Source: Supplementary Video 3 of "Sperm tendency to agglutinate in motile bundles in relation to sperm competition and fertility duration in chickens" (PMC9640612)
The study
The authors compare semen from two Egyptian chicken strains, Sharkasi (naked neck) and Dandarawi (normally feathered). They examine how sperm behave in still and flowing fluid, and relate this to sperm competition and the duration of fertility after artificial insemination.

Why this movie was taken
It is part of the basic description of sperm behaviour in each strain. The text points to this video for Dandarawi semen; the caption gives only a number, so the strain is taken from the text. It is a single phase contrast view with no stain or fluorescent marker. Two long, roughly horizontal lines look like the side walls of a microfluidic channel. In the methods, semen diluted 1:1 was loaded into such a slide and flow was generated by hydrostatic pressure; whether fluid is flowing in this clip is not stated. Magnification, scale and timing are not given for this video, and no clock or scale bar is visible. The file ends with a video-editing software logo, which is not data.

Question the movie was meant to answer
How are Dandarawi sperm arranged, singly or in groups, and how do they move in the channel?

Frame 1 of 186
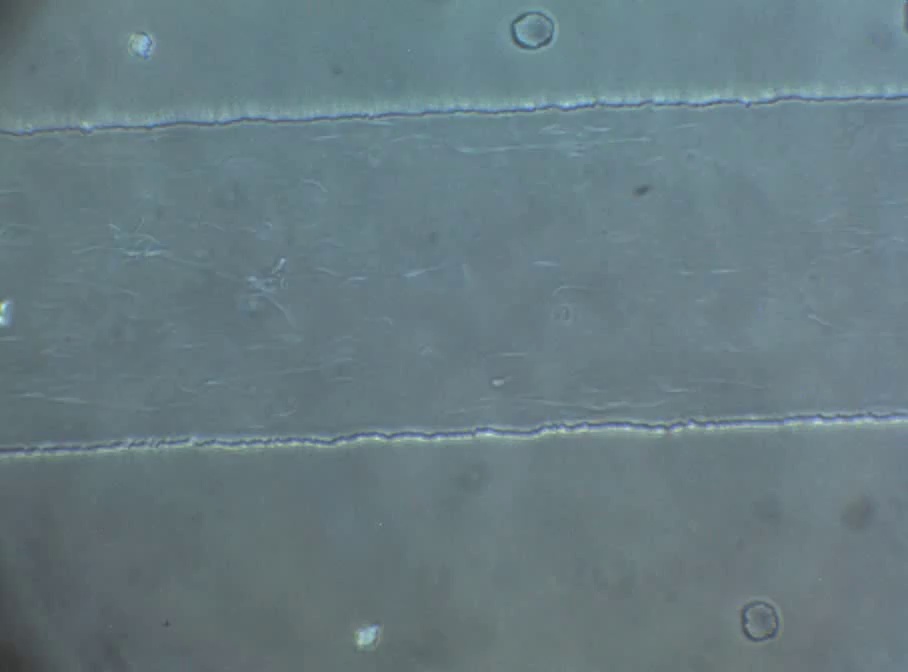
Diluted Dandarawi rooster semen fills the channel, and its working units are threadlike sperm. From other work, each fowl sperm has a slender, slightly curved head packed with condensed DNA, a short mitochondrial midpiece, and a long flagellum in which dynein motors use ATP to slide microtubules and drive a travelling wave. In the hen, sperm must swim through the vagina to reach storage tubules at the uterovaginal junction, so how they handle walls, fluid flow and one another could affect competition and the duration of fertility. The clip asks whether these sperm travel singly or in groups, and how they move between the walls.

At this moment most sperm appear as separate, thin phase-contrast threads spread across the channel, without large bundles. Many lie roughly parallel to the channel axis, notably beside both walls, while a few mid-channel cells curve or lie obliquely. Two small tangles, where several threads cross, could be sperm sticking together, caught on debris, or simply overlapping in depth. The shared alignment could come from fluid shear, wall-guided swimming, or smearing of fast cells along their path during the exposure. A single frame cannot separate these, nor show which cells are swimming.

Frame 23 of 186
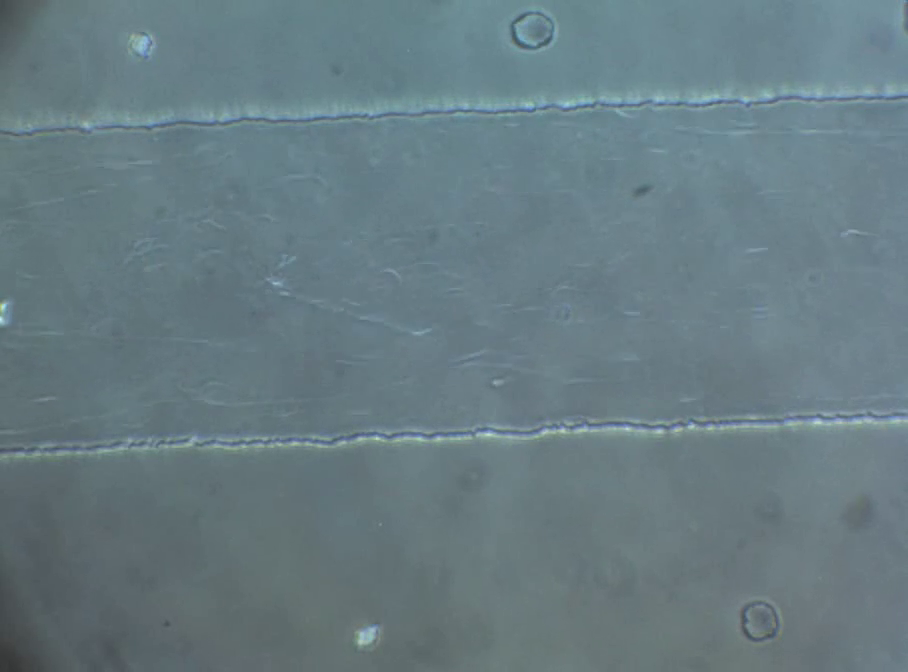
Fluid flow is already carrying the Dandarawi sperm: the free threads move the same way along the channel, by roughly a twentieth of its width per frame, at much the same pace near the walls and farther in, and no group moves against them. Such uniform travel favours advection over independent swimming, though beating flagella could add to it. The sperm stay mostly separate and axis-aligned. A few pause; one curved sperm beyond the central tangle hardly moves for about seven frames.

Both tangles keep their places while some threads change angle, which rules out chance overlap and suggests sperm caught on a surface or on sticky material such as mucus or debris. At first a faint strand runs taut between them. It lets go of the upstream tangle, its loose end is drawn into the central one, and a long oblique strand then emerges on the far side. These are probably one structure slipping through a loose hold, so a strand can pass from one sticking point to the next. The upstream tangle slackens into scattered curved threads as the strand leaves.

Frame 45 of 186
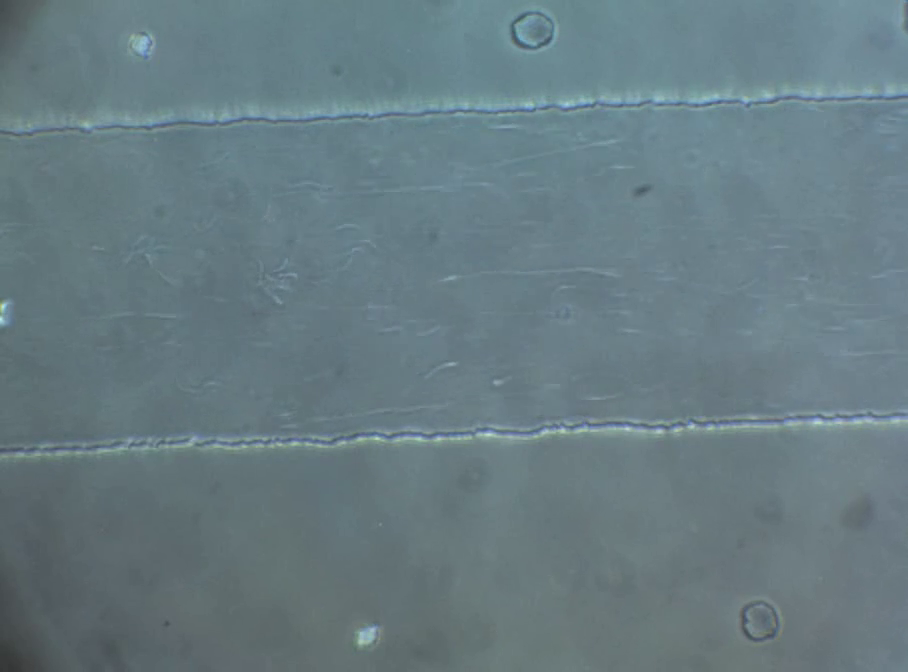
A strand releases from the central tangle and travels down the channel as one unit, so Dandarawi sperm move partly as linked or bundled structures. It first swings from oblique to parallel with the walls. Its thick end then leaves the tangle, roughly triples its speed and moves steadily, which favours a physically joined thread over cells that lined up by chance. The thick end trails, the leading end frays into a fork, and no travelling bend is resolved. Fluid therefore probably carries it, though propulsion by sperm at its far end is possible. The short free threads may be heads alone, with flagella too thin to see here; the fork and the strand's visibility along its whole length favour a tight bundle over a single long sperm.

Similar long strands now lie near both walls. As the strand leaves, the central tangle splays into curved arms that then keep nearly the same angles, so lost tension explains the change at least as well as beating flagella. The neighbouring tangle forms a star again at its old site. Just beyond the central tangle, wavy threads arrive and stop, making a third holding site.

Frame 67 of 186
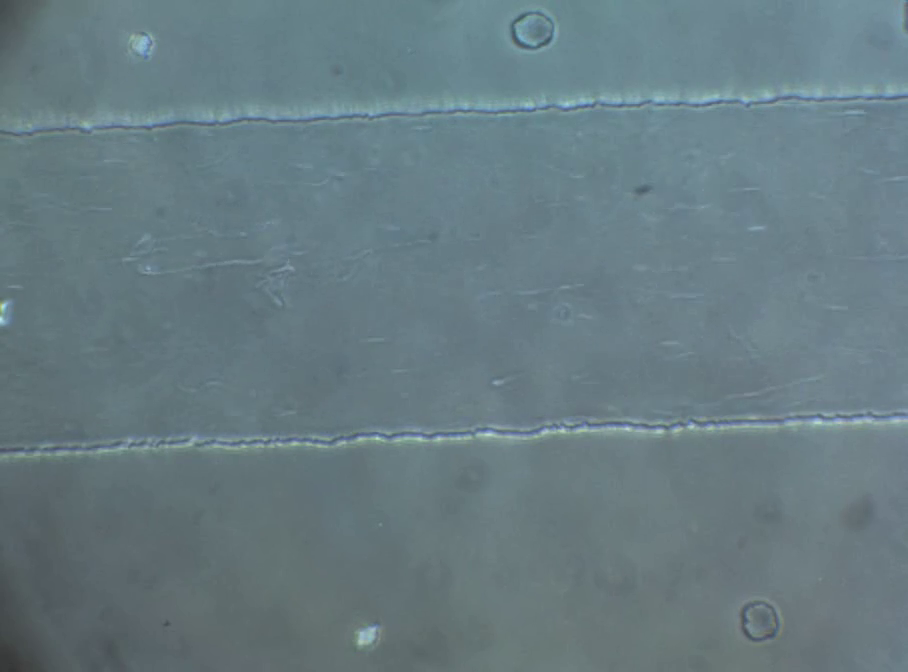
Fluid flow remains the main carrier of the Dandarawi sperm, while fixed objects catch and hold strands for short times. The released strand keeps moving steadily, straight and parallel to the walls, until it is leaving the view. A short bright sperm just beside its path keeps roughly the same pace. Flagella may still beat, but similar speeds for such different structures favour shared advection over swimming.

Another long strand enters from upstream and slows sharply once it spans the gap between the two tangles. Its rear end is now curled into a hook at the upstream tangle, so it is probably held from behind, although contact at its front could also brake it. A strand nearer the upper wall slows to a stop against a fixed dark particle and bows, as a slack thread does when flow pushes it against a snag, before threads slip past.

The downstream tangle keeps its site and nearly the same arms, whereas the upstream one keeps its site but rearranges. The wavy threads beyond the downstream tangle also stay, and one of them is drawn out slowly along the flow. Adhesion at these places resists the flow, and no regular beat is seen in the held sperm.

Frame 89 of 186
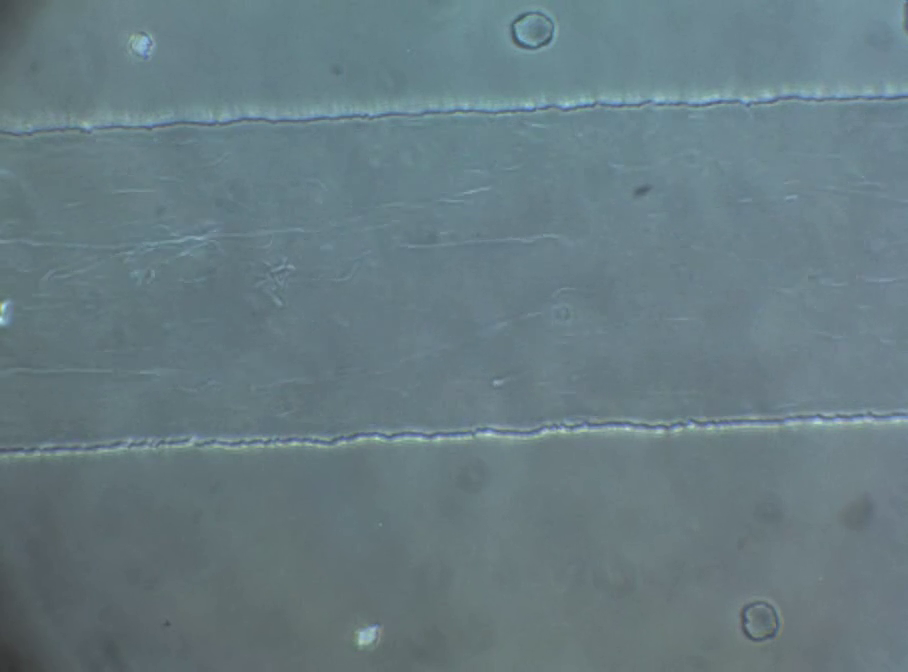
The tethered sperm act as a weak trap in the flow: one strand pulls free of them, and the next is slowed rather than stopped. The hooked rear end of the strand spanning the two tangles comes loose from the upstream tangle, and the strand then slides past the downstream one and continues steadily down the channel, nearly straight. Its leading end fans out as it goes by, as expected for a bundle of several sperm. The downstream tangle keeps its star shape and holds its site, and so do the wavy threads just beyond it.

Behind it, a second long strand enters from upstream and meets the upstream tangle. Its thick part lags there, and the tangle becomes longer and denser with several fine threads splayed along the axis, while a thin leading part already runs on past the downstream tangle. This fraying favours a bundle of sperm over a single long cell, although threads already tethered there could contribute. Sticky material or entangled flagella probably brake it.

Another strand enters closer to the lower wall, so linked sperm keep arriving alongside free ones. Shared downstream travel still favours advection; active swimming remains unresolved.

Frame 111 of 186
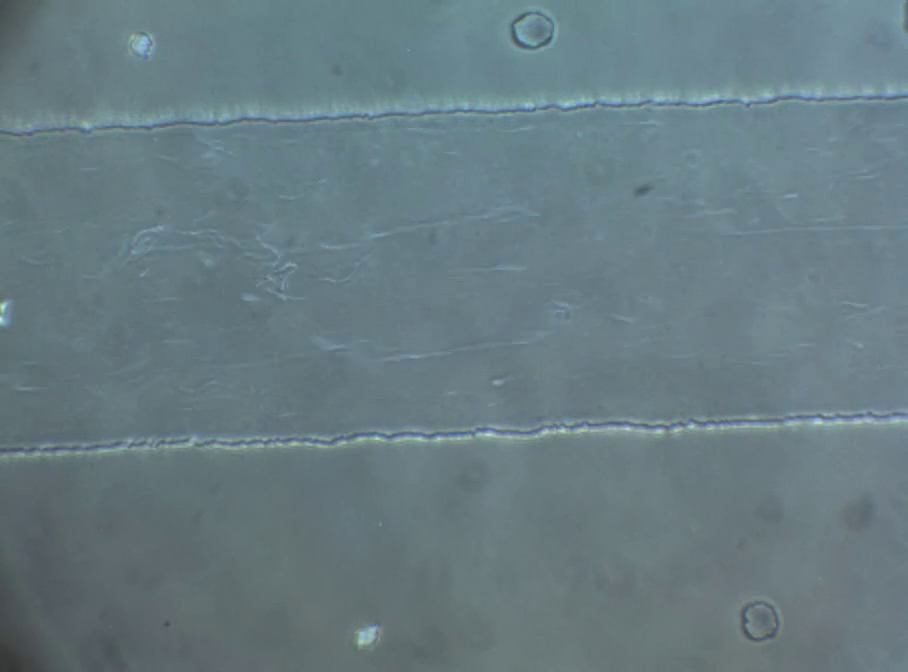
The trap proves leaky: the flow draws sperm through it and leaves a slack bridge between the two tangles. The strand that lagged at the upstream tangle mostly slips past and leaves beyond the downstream one, while bent threads arch over the upstream site and finally reach the downstream tangle, which holds its place. The upstream end of this arch shifts downstream as it becomes more bowed, suggesting slack threads pushed against an anchor. Flagellar bending could add to the curvature, but no regular beat is resolved.

Free groups keep travelling the same way. A branched cluster near the upper wall moves at a little over half the speed of a flared bundle deeper in the channel. Free sperm almost as close to that wall keep nearly full speed, so the side wall alone does not explain the lag; the cluster may lie in slower fluid next to the slide surface or be touching it. The bundle's splayed end trails behind a long, thin strand, again suggesting several joined sperm being carried along, although active swimming within it cannot be excluded. By the end, the front of that strand bends toward a fixed, ring-shaped body.

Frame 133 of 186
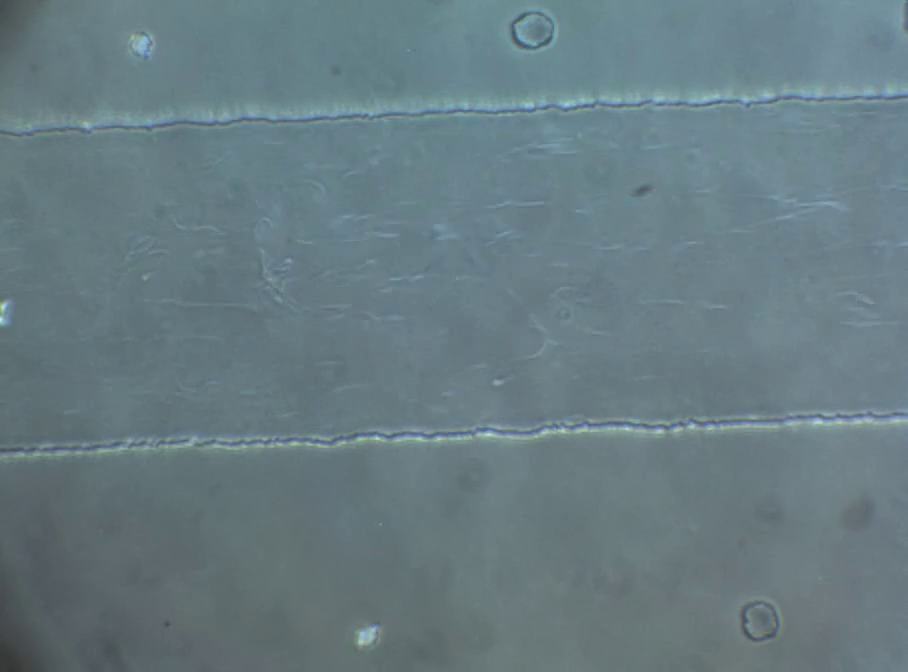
The flow clears most of the bridge between the tangles, so the tethered sperm hold passing groups only briefly. The slack arch crowds against the downstream tangle, straightens into a strand and is drawn past it. A curved thread sweeps along with the strand's rear end and catches on the tangle; when the strand leaves, this thread stays, standing across the flow and ending in a loop. A slack filament tied at one end should swing downstream, so a second attachment, slow fluid near the slide surface or flagellar bending may hold it. A bright sperm also stops between the tangles for about ten frames, turning in place, before it goes. Farther along, an earlier strand speeds up, its leading end splayed.

Deeper in the channel the flared bundle snags. A short thread ties its leading strand to the fixed, ring-shaped body, and its rear slows to about a fifth of its earlier pace while free sperm elsewhere keep flowing. The bundle piles up, splays and breaks into curved pieces, which supports weakly joined sperm rather than single long cells. One piece then crosses the channel, moving sideways at least as fast as downstream, toward the released strand. Flow parallel to the walls would not do this, so a taut link to other threads or active swimming may move it. No thread visibly advances upstream, so swimming remains unproven.

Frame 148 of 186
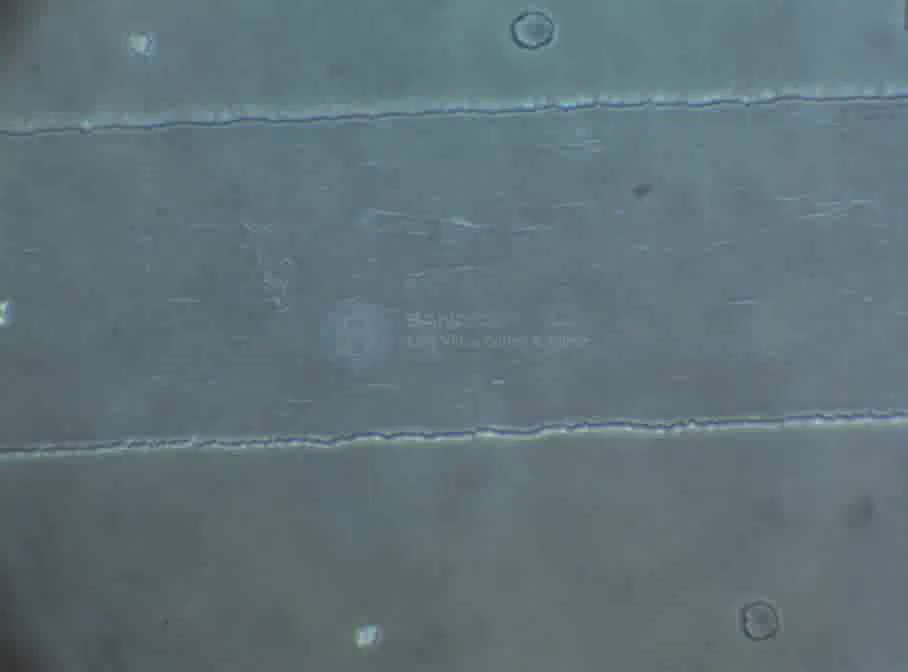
The flow is still carrying free Dandarawi sperm past a few tethered ones in the last few live frames of the clip. The splayed strand far downstream shifts a little farther on. Mid-channel, two groups meet: the rear part of the strand released from the tangles now lies slightly oblique, and the piece of bundle that was drifting sideways reaches its middle, which becomes dense. They may be joining, or only overlapping at different depths.

The downstream tangle holds its site. The loop on its cross-flow thread is no longer clear, and the thread now leans slightly upstream of its foot. Flow alone would push a slack, singly tied filament the other way, so a second attachment, slow fluid near the slide surface or flagellar bending probably supports it. Nearer the lower wall, a bright body stays put while a bent thread close to it, probably another piece of the broken bundle, straightens and drifts on without a visible link to it.

The sperm then all stop together because the video freezes, shortly before the closing logo appears, and compression erases fine threads. This stillness says nothing about loss of motility or of flow, and active swimming remains unproven.

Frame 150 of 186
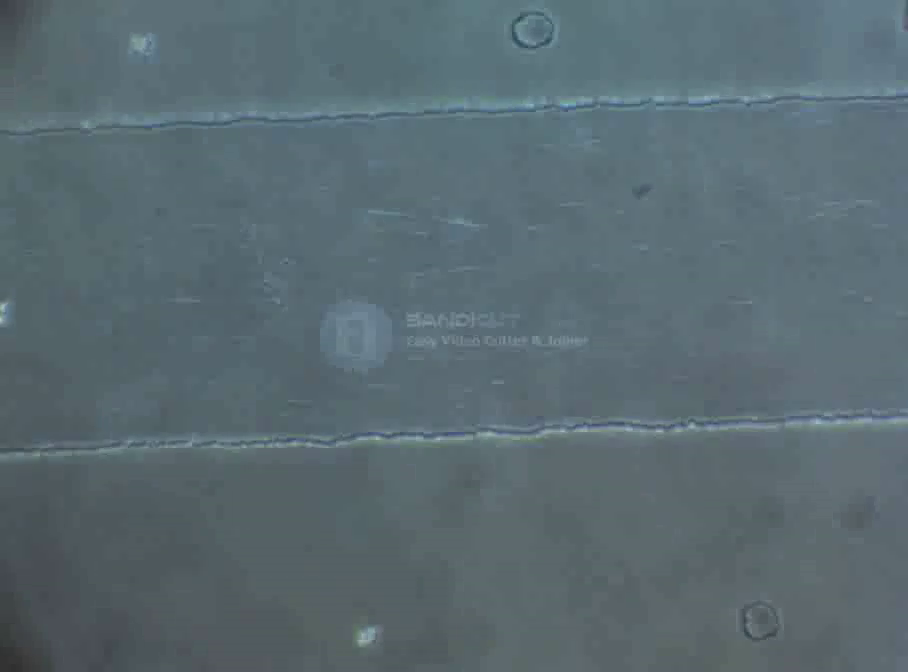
The Dandarawi sperm show no new behaviour here: every thread, including the oblique mid-channel strand and the downstream tangle, keeps its exact position and shape beneath the closing logo. Sperm drifting in flow or beating would not all hold still at once, so this is a frozen picture, and the finest threads are lost to dimming and compression rather than by leaving or dying.

The live part of the clip therefore has to answer the question. It shows mostly separate, axis-aligned sperm, plus some long strands that probably are loosely joined groups, carried the same way along the channel, with a few sperm and particles at fixed sites that briefly hold passing strands. Flow explains most of this transport. One piece of a broken bundle crossed the channel and one tethered thread leaned upstream of its foot, which hints at pulling links or flagellar activity, but no resolved beat or upstream progress demonstrates active swimming. This clip alone cannot link grouping to sperm competition or fertility duration.

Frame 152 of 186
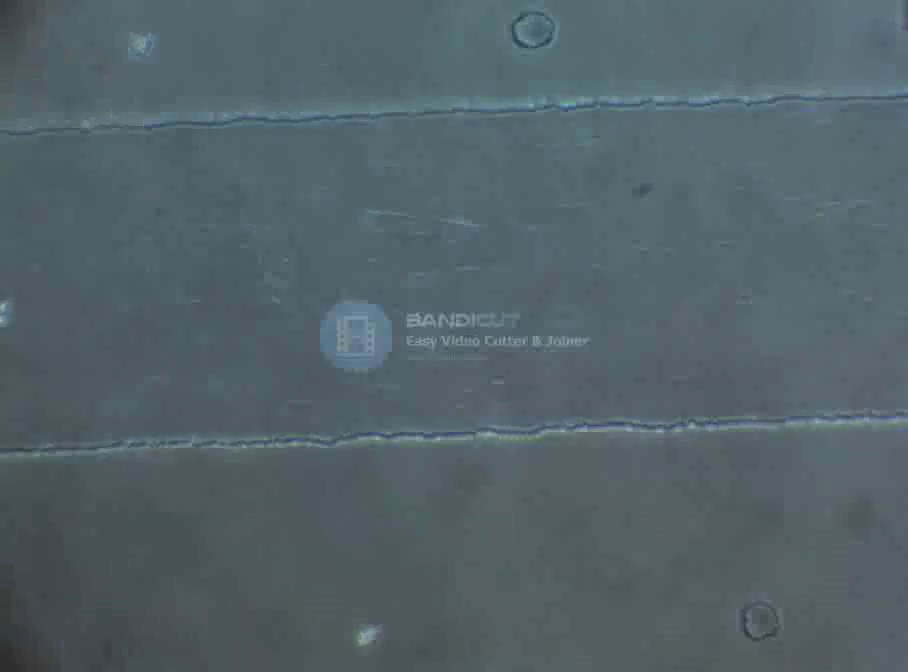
The Dandarawi sperm do nothing new here, because the same frozen picture continues under the closing logo. The oblique mid-channel strand and the remaining short threads keep their positions and angles, and the downstream tangle grows fainter at its site without changing its arrangement. Walls and fixed particles dim along with the sperm, so this loss of contrast comes from the fade and compression, not from sperm detaching, leaving or dying.

The interval therefore neither supports nor weakens the earlier reading that flow carries mostly single sperm and some probably joined strands past a few tethered cells. It also cannot show whether the oblique strand was a lasting bundle or a brief overlap, since the picture froze before it could be followed downstream. Whether flagella were driving any of the movement stays open.

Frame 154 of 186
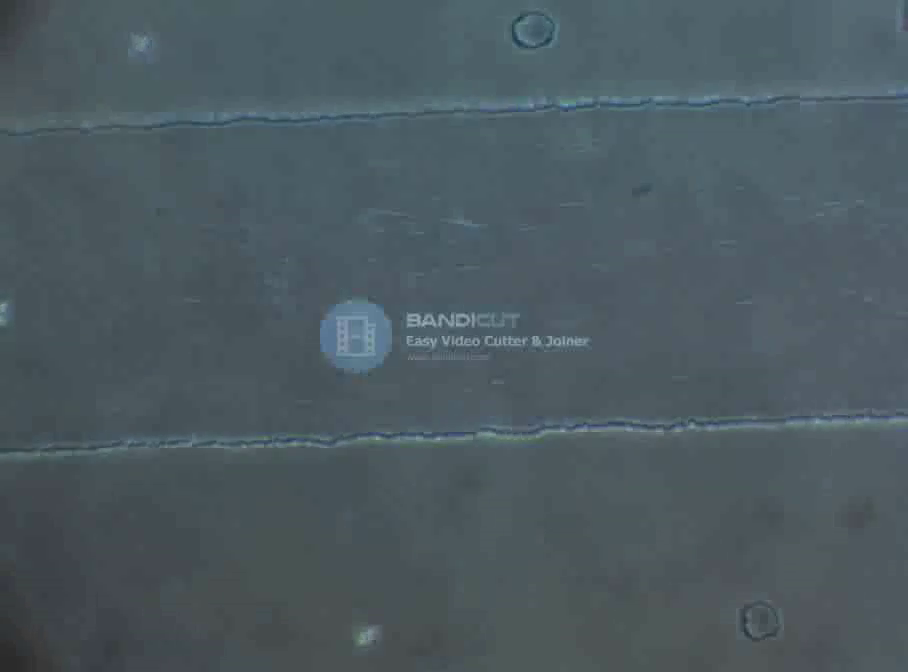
The Dandarawi sperm still show no new behaviour, because the frozen picture simply fades further beneath the closing logo. The oblique mid-channel strand now looks like two separate pieces, but both stay exactly where they were and at the same angle. The faint stretch between them is therefore lost to fading and compression, and it is not evidence that joined sperm came apart. The downstream tangle is reduced to a faint patch at its site for the same reason, so it gives no sign that tethered sperm let go.

This interval adds nothing on whether the sperm swim or how firmly grouped ones hold together. Those questions rest on the live part of the clip, where flow carried mostly single sperm and some probably joined strands past a few tethered cells.

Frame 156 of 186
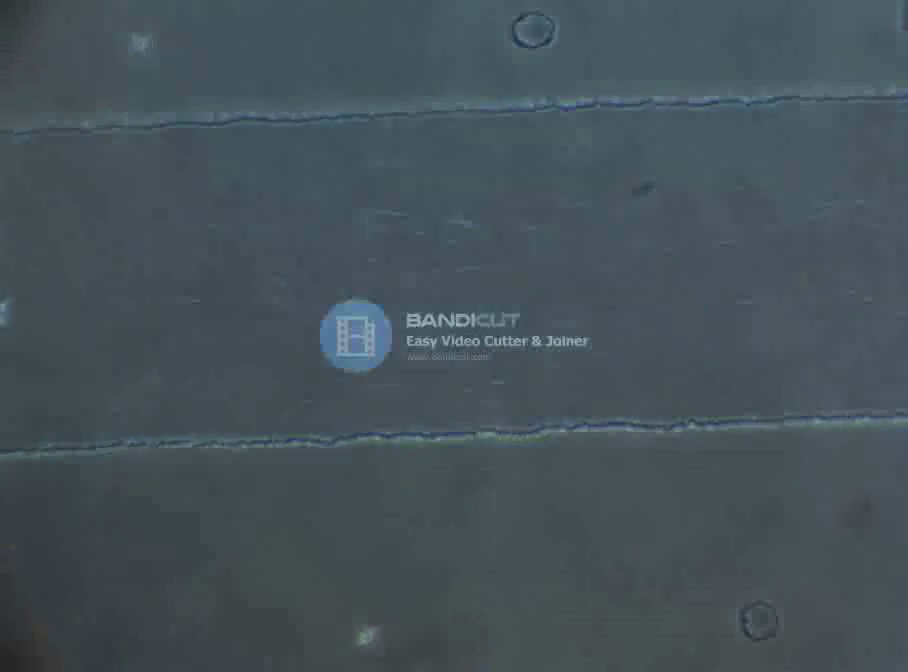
The Dandarawi sperm do not visibly change over this interval, because the same frozen picture keeps fading beneath the closing logo. The two remaining pieces of the oblique mid-channel strand and the few short axis-aligned threads hold their positions and angles. The last faint patch marking the downstream tangle is now almost lost in the background; since the walls and fixed particles stay in place and the finest threads lose contrast first, this reflects fading and compression and not tethered sperm being released.

The sperm that can still be seen are simply the ones with the strongest phase contrast, so their small number says nothing about how many sperm occupied the channel or how they were grouped. The reading from the live part of the clip stands unchanged, and active swimming remains unproven.

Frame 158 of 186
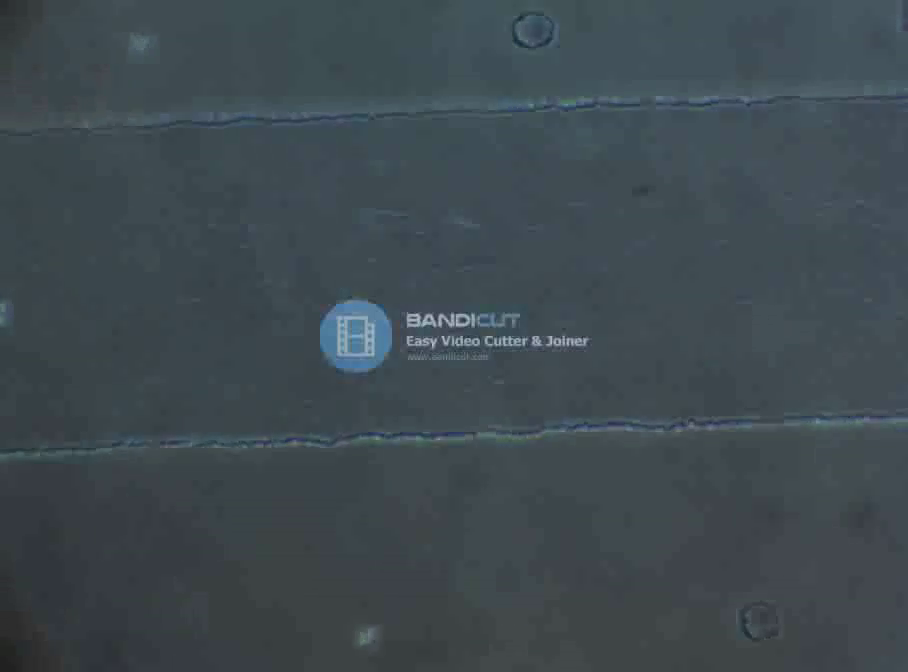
The Dandarawi sperm show no change over this interval, because the same frozen picture goes on fading beneath the closing logo. The two pieces of the oblique mid-channel strand and the few short threads that can still be made out keep their positions and angles, while the faintest threads farther downstream sink into the background. The walls and the fixed dark particle lose contrast in place at the same time, so this loss comes from the fade and compression, not from sperm drifting away, letting go or dying.

The interval therefore adds no evidence on flagellar beating, on adhesion, or on whether the oblique strand was a joined group. The reading from the live part stands: flow carried mostly single sperm and some probably joined strands past a few tethered ones, and active swimming remains unproven.

